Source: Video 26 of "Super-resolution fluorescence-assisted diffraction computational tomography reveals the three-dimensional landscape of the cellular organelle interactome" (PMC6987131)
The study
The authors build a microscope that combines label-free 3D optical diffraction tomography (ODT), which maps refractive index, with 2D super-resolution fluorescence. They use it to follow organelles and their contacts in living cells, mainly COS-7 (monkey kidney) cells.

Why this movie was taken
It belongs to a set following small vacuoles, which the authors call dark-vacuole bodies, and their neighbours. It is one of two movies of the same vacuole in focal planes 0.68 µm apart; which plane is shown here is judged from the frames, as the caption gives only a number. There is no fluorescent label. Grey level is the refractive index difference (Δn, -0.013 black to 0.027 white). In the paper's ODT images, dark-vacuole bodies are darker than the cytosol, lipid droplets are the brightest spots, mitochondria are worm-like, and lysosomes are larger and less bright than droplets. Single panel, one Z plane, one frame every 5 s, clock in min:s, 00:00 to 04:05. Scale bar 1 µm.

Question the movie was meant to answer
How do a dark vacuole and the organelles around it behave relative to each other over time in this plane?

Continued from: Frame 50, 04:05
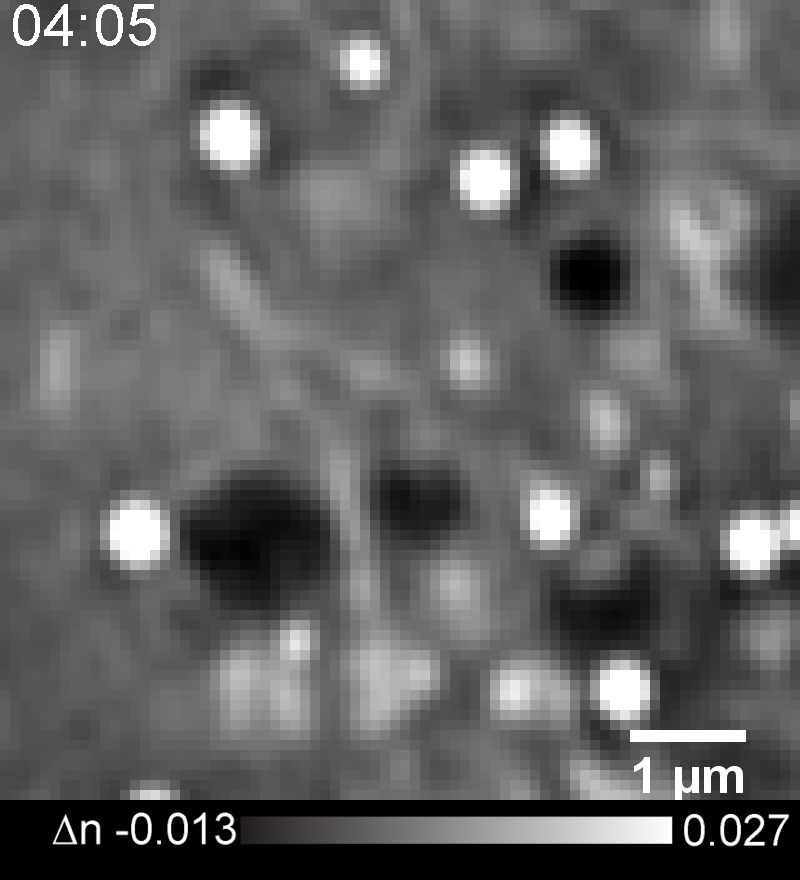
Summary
Refractive index alone separates dilute vacuoles, lipid-dense droplets, tubular mitochondria and probable lysosomes in crowded cytoplasm, probably of a COS-7 cell. The large vacuole moved about 0.5 µm and its droplet 0.6 µm by 00:10, then the vacuole shifted back and forth, ending roughly 0.5 µm from its start. Its section here varied from about 1.15 to 1.3 µm, tending to narrow when it widened in the paired plane, so it bobbed between planes rather than changing size. The droplet trailed, led, separated (01:10, 02:15, 03:15–03:30) and returned. A mitochondrion, or overlapping tubules, curved along the vacuole. It stood about 1 µm away at 01:35, regained contact by 01:50, and mostly ran between this vacuole and a smaller one thereafter. The smaller vacuole also darkened in one plane as it paled in the other, so its fading was focal movement; the smallest dark body left this plane around 03:00 and came back at 03:45. Some steps were shared regionally (00:10, 02:45, 03:45), while others were selective. In other work, motors, cytoskeletal flow and membrane tethers produce such behaviour; here those forces are inferred. I saw no fusion between the two vacuoles, and no fission of the mitochondrion could be established.

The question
The movie answers it partly. In this plane the droplet is a lasting but loose companion: centre spacing was about 0.9–1.1 µm in most frames, stretching to nearly 1.3 µm at 02:15 and 03:20–03:30 and recovering within 5–10 s. At those moments the surfaces stood roughly 0.3–0.4 µm apart, far beyond the 30 nm typical of a membrane contact site (PMC4585249), so a close contact cannot have been continuous. Following during the vacuole's reversal (00:40–00:50) still favours a link or shared pull over pushing. The mitochondrion's association is intermittent (lost at 01:35, regained by 01:50). The second vacuole stays 1.2–1.6 µm from the first, centre to centre, throughout, though the two often move out of step. Contacts among other droplets were mostly temporary (01:05, 03:40–03:45). Unlabelled sections cannot separate tethering from confinement, or identify the vacuole's membrane. In the paired plane the cell's margin runs close beside the vacuole, where this plane still shows cytoplasm above the vacuole's level. Adherent cells usually narrow upward, so this is probably the lower plane, and the nearby margin makes confinement a serious alternative.

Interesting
1. The droplet works around the vacuole, from below it (00:00) to its left side (04:05), roughly 70° with little net change in spacing. This could mean a tether mobile in the membrane, or a droplet trapped between vacuole and cell margin. I am confident of the path, but unsure of the cause. Test it with membrane and contact-site labels, 3D tracking, and tether depletion.

2. An elongated dense body left of the vacuole keeps its place within about 0.2 µm and its upright orientation for the whole movie, while its neighbours move. In the paired plane a dense wedge sits at the cell margin about 0.3–0.4 µm from it and is just as still, so the two are probably one structure anchored at the edge, perhaps adhesion-associated. I am fairly sure it stays, and unsure of its identity. Label adhesions, membrane and microtubules, then perturb each.

3. The two vacuoles stay neighbours without visibly fusing, often with a mitochondrial tubule between them. The tubule could be a barrier or share contacts with both, but chance crowding is equally plausible. Image volumes with mitochondrial and endosomal markers, compare spacing with randomised positions, and test whether displacing mitochondria changes fusion.

